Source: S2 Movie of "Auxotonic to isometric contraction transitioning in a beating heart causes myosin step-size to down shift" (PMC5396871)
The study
The authors image single myosin motors in the heart ventricle of live, tricaine-treated transgenic zebrafish embryos (3-4 days post fertilization), to measure the orientation of the myosin lever-arm over time and derive step-size and step-frequency.

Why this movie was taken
It is one of four example recordings (S1-S4 Movies) of candidate single molecules, from beating hearts (slowed to about 50-60 beats per min) or hearts briefly stopped with more tricaine; the caption does not say which condition this one shows. The embryos express human ventricular regulatory light chain tagged with photoactivatable GFP (cmlc2 promoter), sparsely photoactivated. Brightness reports GFP fluorescence under inclined (HILO) illumination. The grey square appears to be the 11x11 camera-pixel patch used for each candidate; the slider and buttons above are player controls, not data. Images were acquired at 10 per second; no clock or scale bar is printed, and whether each movie frame is one camera frame is not stated.

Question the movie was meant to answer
How do the brightness and its pattern in this small patch change over time, and does the signal behave like that of one fluorescent molecule?

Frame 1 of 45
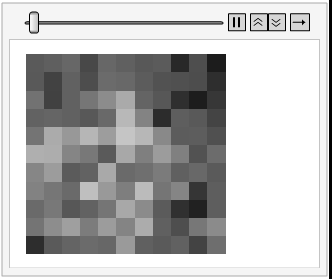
The system is the beta-cardiac-type myosin motor in the ventricle wall of a living zebrafish embryo. In each sarcomere, myosin heads project from thick filaments, bind actin, and use ATP hydrolysis to swing a lever-arm that pulls the thin filament. The regulatory light chain wraps the lever-arm near its junction with the thick filament, so a GFP fused to it should tilt as the lever-arm swings. Here the human light chain carries photoactivatable GFP, and only a few copies are switched on. Because a fluorophore emits as a dipole, its orientation shapes both the brightness and the pattern of light across neighbouring camera pixels; following that pattern should report lever-arm rotation. A lone GFP should also hold a limited brightness, perhaps blink, and bleach in one step.

At the start, the patch gives a weak, uneven GFP signal. The brightest pixels form a loose group near the centre, but similarly bright ones lie scattered toward its lower and left parts, and one side is dark. No compact spot stands out, so an emitting molecule may be present but is not resolved from shot noise, out-of-focus tagged myosin and tissue autofluorescence. One frame cannot show whether the heart is beating or the lever-arm is moving.

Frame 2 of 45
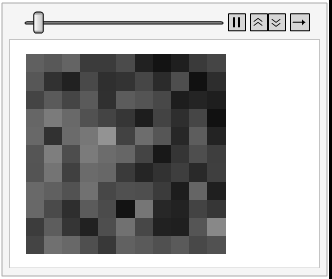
The ventricle wall sends less light into the whole patch than it did one frame ago, so most of this change probably comes from the shared background rather than from one tagged lever-arm. A single GFP going dark, or tilting its dipole, should mainly dim a few pixels around its own position. Here the loose central group fades, but the edges and the already dark side fade too. Out-of-focus tagged myosin or autofluorescent tissue may have shifted out of the inclined light sheet as the wall moved, or some of that background may have bleached; a small change in illumination would look similar.

What remains is a faint signal, stronger on the left half, with its brightest pixels just left of centre. That group does not clearly match the earlier one and barely exceeds the pixel noise. A molecule blinking off within the general dimming is possible, but this is not yet a one-step bleach or evidence of lever-arm rotation.

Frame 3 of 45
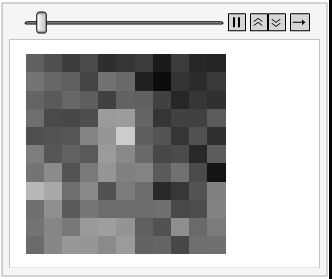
The ventricle wall is sending more light into the patch again, so the earlier dimming was reversible. This makes permanent bleaching of the background, which I had allowed for, an unlikely cause. The gain is uneven: the lower part brightens strongly, while the upper right corner stays dark. Tagged myosin or autofluorescent tissue moving back into the light sheet would fit that better than a uniform change in illumination, but two reversals are too few to tie it to a heartbeat.

Within this rise, a group about two pixels wide and four tall stands out near the centre, peaking just above it. This is the best candidate so far for a focused GFP on one light chain. It could be a molecule leaving a dark state, or a dipole tilting with its lever-arm so that more light is collected. However, pixels at the left and lower edges are nearly as bright as most of the group, so background plus shot noise could still produce it, and its elongation cannot yet be read as lever-arm orientation.

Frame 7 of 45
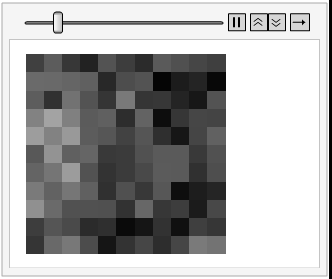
The candidate light chain held its place for a short time, then the ventricle wall dimmed across most of the patch. The peak just above centre stayed on the same pixel for three successive frames and broadened to a bright group about two pixels square, which makes shot noise alone less likely than I allowed. It then faded as the background evened out, and the brightest pixel appeared about two pixels lower. A lever-arm swing moves its GFP only nanometres, so a jump that large would need wall motion, another emitter or noise.

Now the centre is dark and only a loose group remains near the left edge. Because the lower edge also lost light abruptly, tissue moving out of the light sheet probably explains this better than one GFP bleaching, though the molecule could have blinked off too. The dim phases come five frames apart, too few to establish a heartbeat.

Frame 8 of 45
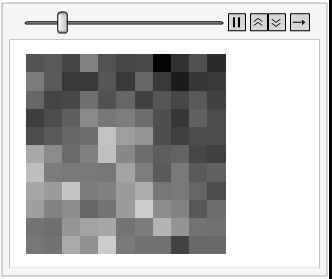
The ventricle wall has brought fluorescent material back into view within one frame, reversing the last dimming. The gain is greatest in the lower half, as in the earlier recovery, while the upper left dims. A simple change in illumination would not redistribute light this way, so tagged myosin or autofluorescent tissue moving relative to the light sheet remains the likelier cause.

A candidate GFP-tagged light chain may have returned too: the brightest central pixels are a vertical pair just left of centre, close to the earlier peak. That would weaken bleaching as the reason the centre went dark, but pixels far below and to the left are equally bright, so one emitter cannot explain the pattern and lever-arm tilt cannot be read.

Both dim-to-bright recoveries come five frames apart. If each movie frame is one camera frame, that is 0.5 s, about half a slowed beat. The wall might cross the sheet twice per beat, but two recoveries cannot establish that.

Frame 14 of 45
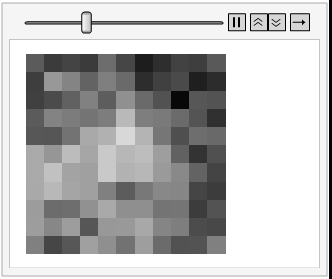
A GFP-tagged light chain near the centre of the patch now looks more likely, because the signal there keeps returning to nearly the same place. It was weak just after the last recovery, strengthened, faded along with much of the patch, then came back as a compact peak and held for three frames, ending as a group about three camera pixels wide and four tall. A molecule blinking on a fixed thick filament would do this; so would repeated refocusing of the wall.

The dimming in between was shallow, about 15% of the patch light against about a third in the two before, and it came four frames after the last one. Gaps of five and four frames still allow a loose rhythm, but three dimmings cannot establish a heartbeat. The upper right stays dark throughout, so the tissue probably moves little across the patch.

The peak wanders by about one camera pixel, too far for a nanometre-scale lever-arm swing alone, so noise or slight wall motion probably contributes. A bright pair at the lower edge also outshone the centre for one frame, from another tagged myosin or noise. The left side has brightened, so part of the latest rise is background, and no one-step bleach has occurred.

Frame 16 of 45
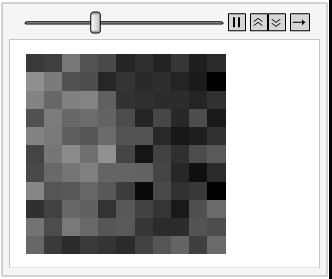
The candidate light chain gave its clearest signal yet, then vanished as the ventricle wall dimmed across the whole patch. First its light gathered into two adjacent camera pixels just above centre, close to the earlier peak, while much of the surrounding group weakened. Background alone would not sharpen this way, so a tagged myosin coming into better focus is likely; its GFP dipole tilting with the lever-arm could also redistribute the light.

One frame later no spot remains, and the right half is darkest while the left keeps a diffuse glow. Because background fell along with the candidate, this is not a clean one-step bleach; tissue moving relative to the light sheet is more probable, though the GFP may also have switched off. The dark zone now reaches nearly to the centre, weakening my claim that tissue moves little.

Dimmings of differing depth have now come five, four and five frames apart. A loose rhythm is therefore more likely than chance wall movement, but a heartbeat remains unproven.

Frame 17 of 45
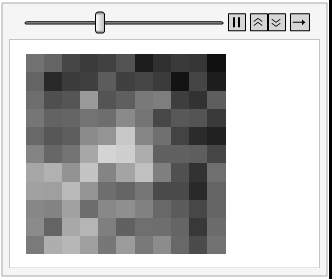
The tagged light chain was not bleached: one frame after it vanished, a compact GFP signal is back at the patch centre, with its three brightest pixels touching at or just above centre, close to the earlier peaks. This repeated return to one place favours a myosin held on a thick filament over chance noise, although the authors probably centred the patch on this candidate.

The ventricle wall contributes again too. The lower left brightens strongly and the right side modestly, while parts of the upper left dim, as in the second recovery. Tissue shifting relative to the light sheet explains that unevenness better than changing illumination; the GFP might also have left a dark state at the same moment.

Two further bright pixels flank the peak below, with a dimmer one between them. A tilted or defocused dipole could spread light unevenly, but so could shot noise over this background, so a lever-arm swing still cannot be read.

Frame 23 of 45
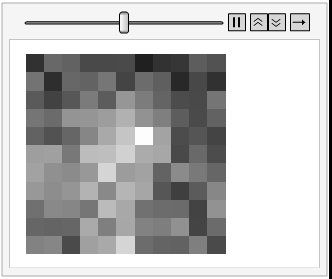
The candidate light chain lost light mainly at its own position this time, as a switching GFP might, but the moment also fits the wall's rhythm. Its signal grew from two touching points into the most compact central spot so far, about three camera pixels across and peaking at the patch centre. One frame later its excess over the surroundings had fallen by about half, leaving a broad remnant without a clear peak. The surrounding ventricle wall dimmed by only about 5% and its upper left brightened, unlike the earlier whole-patch losses. Blinking, or a dipole tilting with its lever-arm, would give such a local loss. However, it came four frames after the last dimming, just when another was due, so a shallower pass of the wall through focus explains it at least as well.

The GFP had not bleached: a scattered, weaker signal came back around the centre one frame later, and the light there has now regained its earlier total. One very bright point stands just above and beside the earlier peak, beside a diagonal band of moderate brightness. Optical blur should spread a molecule's light more widely, so that point probably includes shot noise. The changing shape is compatible with dipole rotation, but wall background and noise could also produce it.

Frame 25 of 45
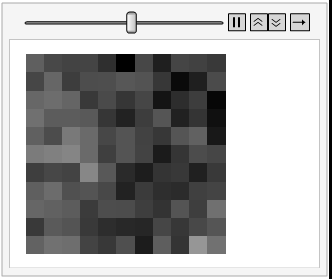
The tagged light chain and the surrounding ventricle wall lost light in two stages, suggesting two processes. First the candidate lost its bright peak, leaving only a few moderate pixels around the centre, while the wall beside it held steady and its upper left brightened. The GFP may have entered a dark state or tilted with its lever-arm, but part of the drop is probably just the end of a one-pixel noise spike.

One frame later the whole patch dimmed sharply, far beyond the reach of one fluorophore. The loss includes the edges and is more even than in earlier dimmings, so a drop in illumination or in out-of-focus background is harder to exclude, though wall motion remains plausible. The faint glow left on one side resembles earlier dim phases, as if the tissue returned to a similar state. No central spot survives, but previous returns make bleaching premature.

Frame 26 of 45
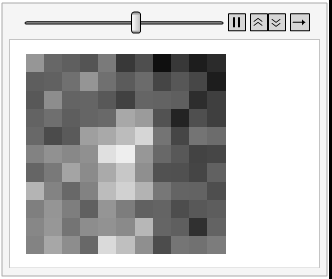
The candidate light chain had not bleached: one frame after the patch-wide loss, GFP light is back at the centre as a connected group about three pixels wide and five tall, peaking on two touching pixels where earlier peaks appeared. The centre gained far more than its surroundings, so a focused emitter returned on top of recovering wall background, which rose mainly in the lower left and little in the upper right.

This weakens the illumination drop I allowed for last time: dimmer light alone should have left a fainter central spot, but the centre had been no brighter than the left side. The ventricle wall carrying the myosin out of the light sheet and back fits both changes; GFP blinking at the same moment would require a coincidence.

The tall shape could reflect a tilted lever-arm dipole, defocus or a neighbouring tagged myosin. A bright pair at the lower edge, too far away to be the same spot, suggests another source or noise.

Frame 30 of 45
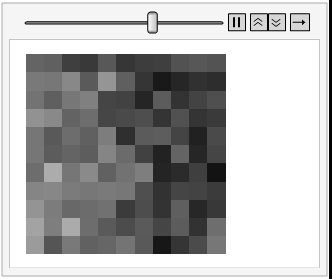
The candidate light chain lost its spot gradually, and then the ventricle wall dimmed across the patch in one frame, so this was again no one-step bleach. The central GFP light first spread to about four pixels wide, still peaking at the centre, then sank to a modest pair of pixels over two frames while the right side of the wall held or brightened. A myosin drifting out of focus fits this broadening and fading; blinking or a tilting lever-arm dipole could contribute.

The lower edge stayed brighter than average near the earlier pair and peaked there just before the dimming, so a second source, perhaps another tagged myosin, is now likelier than the noise I allowed for.

The dim state again leaves a diffuse glow on the left and a dark right half, five frames after the last patch-wide loss. Repeated return to a similar state strengthens cyclic wall motion, possibly the heartbeat, though the rhythm is still too loose to prove it.

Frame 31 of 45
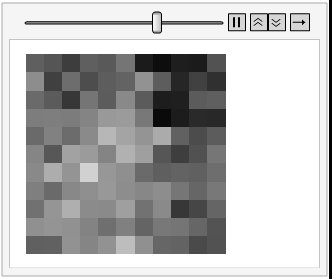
The ventricle wall and the candidate light chain recovered together within one frame, so this dark phase was not bleaching either. GFP light returned at the patch centre as a connected group about three pixels across, including the central pixel, where almost no spot had survived. The wall also brightened through the middle and lower right, while the area above and to the right of the centre grew darker. That uneven gain again fits tagged myosin moving back into the light sheet better than a change in illumination.

The return is less clean than the last one. The brightest single pixel lies two pixels beside and one below the centre, too far for lever-arm rotation to have moved the GFP. It is probably shot noise or a neighbouring emitter, so dipole orientation cannot be read. One bright pixel at the lower edge is only weak support for the second source.

Dark phases last one frame, and this recovery follows the previous one by five. That suits brief, repeated wall motion, but does not prove a heartbeat.

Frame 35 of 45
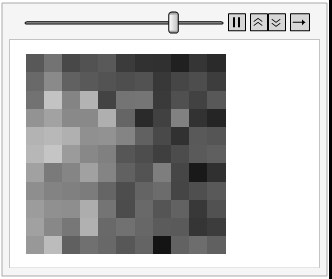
The ventricle wall went through another bright-to-dim cycle, and this time the GFP light looks like more than one tagged light chain. Two separate peaks strengthened first: one just above the centre, the other at the off-centre place that stood out at the last recovery, now with bright neighbours. That point was therefore less likely shot noise than I said, and a neighbouring tagged myosin gains weight. Next the light gathered into one compact group beside the centre, then spread into a diffuse patch without a clear spot. Wall motion or two emitters changing brightness could do this; lever-arm rotation alone could not span such a distance.

Now the centre and right half are dark while the left side keeps essentially all its light, so this is not a patch-wide loss. Tissue shifting sideways or partly out of the light sheet fits far better than dimmer illumination. The last three losses at the centre are five frames apart, strengthening a cyclic motion such as the heartbeat. With neighbouring light rising and falling too, this dark centre cannot be called a single-molecule bleach.

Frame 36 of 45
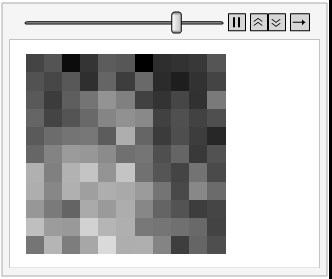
The ventricle wall has moved back toward its bright state within one frame, but this time it returns mostly background and not a clear tagged light chain. GFP light rises strongly below the centre and along the lower edge, while the upper left, bright a frame ago, fades and the right side stays mostly dark. Earlier recoveries showed the same shift toward the lower half, so the wall carrying tagged or autofluorescent material through the light sheet remains the best explanation; brighter illumination would not dim one region.

The candidate is not resolved. The central pixel is only moderate, single brighter pixels lie just above and below it, and the brightest ones sit at the lower edge, near the possible second source. A dipole tilted with its lever-arm cannot be separated from noise here, and the GFP may be dark, defocused or bleached.

The last three recoveries are five frames apart, further supporting cyclic motion such as the heartbeat without proving it.

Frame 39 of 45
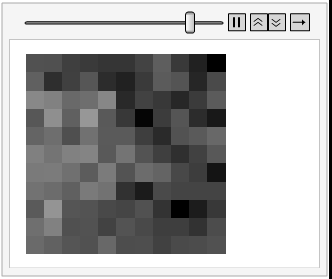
The ventricle wall has gone through another bright-to-dim cycle, and its timing now looks like a steady rhythm sampled coarsely. GFP light in the lower half first fell and evened out; a weak central group then narrowed to two bright pixels touching at a corner, one at the patch centre. In the next frame the whole patch dimmed, leaving a faint left-sided glow without a spot, as in earlier dark phases.

This loss comes four frames after the last one, so my five-frame spacing was too exact. A cycle of about 4.6 frames fits the mixed gaps better and favours cyclic wall motion, probably the heartbeat. At one camera frame per movie frame, two crossings per beat would mean about 65 beats per minute, close to the slowed rate.

The central pair suggests that the candidate light chain had not bleached before this loss, but it barely exceeds noise. Since the background fell with it, neither bleaching nor a lever-arm swing can be read.

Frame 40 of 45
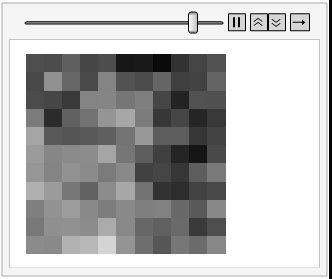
The ventricle wall has returned to its bright state within one frame, again without restoring a clear spot from the candidate light chain. GFP light rises across the lower left and along the lower edge, while part of the upper left fades and the right side beside the centre stays dark. This is the familiar uneven recovery, so fluorescent wall moving through the light sheet remains likelier than a change in illumination. It follows the last one by four frames, as a 4.6-frame cycle allows.

The central pixel barely changes while its surroundings brighten, and only scattered brighter pixels lie around it. With two successive recoveries lacking a resolved spot, a dark or bleached GFP gains some weight, though defocus remains possible and no clean step was seen.

The strongest light is a connected group at the lower edge, peaking near the earlier bright pair. That supports a second source, perhaps tagged myosin centred just outside the patch; lever-arm rotation could not move the candidate's light that far.

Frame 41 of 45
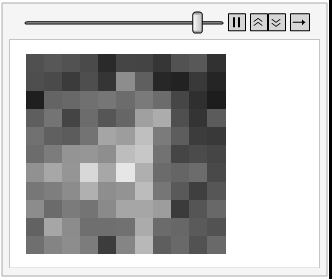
The candidate light chain was probably not bleached after all: GFP light has returned at the patch centre after two recoveries without a clear spot, so the case I made for bleaching weakens. Four touching pixels, including the central one and a peak just below it, brightened in one frame while the lower left and left edge of the ventricle wall mostly faded. Rising background would not do that, so a tagged myosin coming into focus or a GFP leaving a dark state fits better.

The light is too spread out for one clean emitter. A separate bright pair stands about two pixels to one side, roughly as far from the centre as the earlier neighbouring peak, and a moderate strip runs down to the lower edge. Neighbouring tagged myosins, defocus or noise could add these; a lever-arm swing could not span that distance.

The lower-edge peak collapsed to one of the darkest pixels nearby, so that second source is less secure than I said.

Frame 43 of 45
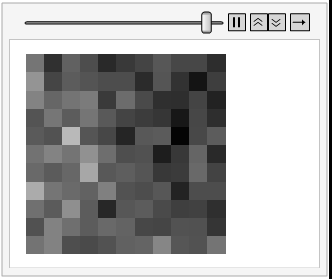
The ventricle wall has gone through another cycle, and the light at the patch centre first shifted sideways and then vanished. The peak on and just below the centre faded while a tall band one to two pixels to the right persisted and became the brightest feature beside it. Slight tissue displacement, or the candidate light chain dimming beside a neighbouring tagged myosin, could do this; a nanometre-scale lever-arm swing could not.

One frame later the band and lower half went dark together, but the upper left edge brightened. Uniformly weaker illumination, or one GFP bleaching, would not produce both changes, so wall moving through the light sheet remains the best explanation. The few brighter pixels left of centre are too scattered to be a convincing spot.

This loss follows the last by four frames, consistent with the roughly 4.6-frame cycle and probable heartbeat. Because the background again changed with the candidate, its disappearance is not evidence of single-step bleaching.

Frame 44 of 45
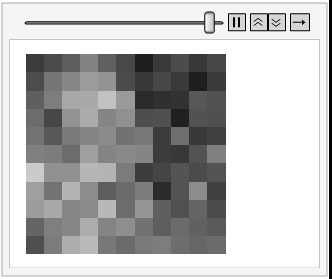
The ventricle wall has returned to its bright state within one frame, but GFP light comes back in a different place and the candidate light chain is not resolved. Light rises across the left and middle of the patch while the right half stays mostly dark, so fluorescent wall moving through the light sheet still fits better than stronger illumination. Earlier recoveries favoured the lower half; now a connected group also appears above and left of the centre, peaking about three pixels from it. The wall may have settled slightly differently, or another tagged myosin may have come into view; lever-arm rotation could not move the light that far.

The central pixel brightens only with its surroundings, so a dark, defocused or bleached GFP all remain possible.

This recovery follows the last by four frames, as that one did. Two such short intervals do not fit a strict 4.6-frame cycle, so I overstated its regularity; a heartbeat of slightly varying length remains plausible.

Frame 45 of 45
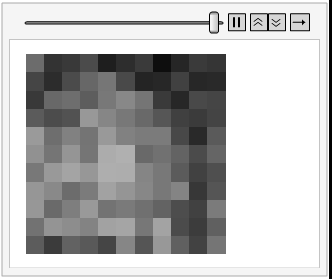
The candidate light chain was probably not bleached by the end of the movie: GFP light is back at the patch centre as a compact block two pixels square that includes the central pixel, evenly bright. Meanwhile the ventricle wall dimmed above and to the left, where the last frame's off-centre group largely faded, so rising background cannot explain the return. A tagged myosin coming into focus, its GFP leaving a dark state, or the wall shifting slightly and carrying the light toward the centre would all fit. Another tagged myosin above and to the left is now less secure, since that group lasted one frame.

As four frames earlier, the centre recovered one frame after the wall, perhaps because myosin and background cross the light sheet at different phases.

The block only modestly exceeds pixels to its left and near the lower edge. Overall, a recurring emitter on moving tissue fits best, but this movie shows no clean one-step bleach, and neither a single molecule nor lever-arm rotation can be established by eye.

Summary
In ventricular sarcomeres, myosin heads bind actin and use ATP to swing a lever-arm. The movie follows a candidate GFP-tagged light chain on that lever-arm. If each movie frame is one camera frame, it lasts about 4.5 s.

The ventricle wall's diffuse light fell at frames 2, 7, 16, 25, 30, 39 and 43 (about 0.1, 0.6, 1.5, 2.4, 2.9, 3.8 and 4.2 s), by about 17–40% of the patch light, usually recovering one frame later. Weaker or more local losses came at frames 11, 20 and 35 (1.0, 1.9 and 3.4 s). A central emitter kept returning: as a broad group at frame 14 (1.3 s), two touching points just before the loss at frame 16, a compact spot at frame 19 (1.8 s), and a tall, bright group at frame 26 (2.5 s). After the later losses, background came back at frames 36, 40 and 44 without a clear spot, but a central group reappeared at frames 41 and 45 (4.0 and 4.4 s). In the deep losses the centre lost nearly half its light and the left edge only about 14%. The wall therefore probably moves repeatedly through the light sheet, carrying tagged myosin with it. No lever-arm swing could be read.

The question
The movie answers this partly. Brightness fluctuates rhythmically, and its pattern alternates between a central group and a diffuse glow that is dim on the right. The emitter returns near one place (frames 14, 17, 19, 26, 41, 45), as one fixed fluorophore could, and the central light shows no net decline. At frame 20 the spot roughly halved with only about 5% background loss, which resembles single-emitter switching, but that loss falls where the rhythm places a dimming. Losses recurring every four to five frames fit wall motion better than random blinking. The light also sometimes spreads or splits (before frame 35, and at 41), and no one-step bleach occurs. In related work on skeletal muscle, single myosins were recognised by stepwise photoactivation and bleaching (PMC4892436); neither step appears here. Single-molecule behaviour is therefore plausible but unproven, and dipole rotation cannot be separated from motion and noise by eye.

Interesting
1. Ten dimmings, deep and shallow, recur about every 4.6 frames. The wall may cross the light sheet twice per slowed beat, giving roughly 65 beats per minute. Companion recording S1 dims in the same way, about every 3.7 frames; S3 and S4 show no comparable whole-patch losses, as stopped hearts might, though their conditions are not stated. I am confident of the recurrence and moderately sure of a heartbeat cause. Simultaneous faster wall imaging would test it.

2. The central light tends to recover more slowly than the background. Averaged over the cycles, the patch regains most of its light in one frame, while the central spot keeps strengthening for two or three; frames 40–41 and 44–45 show this best. Candidate and background may lie at different depths, or the GFP may leave a dark state or change orientation during the beat. My confidence is low to moderate, since at frame 26 both returned together. Averaging many candidates by beat phase, with a nearby fixed marker, could separate these.

3. The right side stays mostly darker, while extra light appears intermittently at the lower edge (10, 26, 29, 40) and beside the centre (before 35, and at 41–43). Averaged over the bright frames the lower edge is no brighter than its surroundings, so any source there is not steady. The patch may span a myofibril or cell edge with neighbouring tagged myosins. The dark side is fairly secure, the neighbours much less so. A wider field with a sarcomere or membrane marker, followed through bleaching, would help.

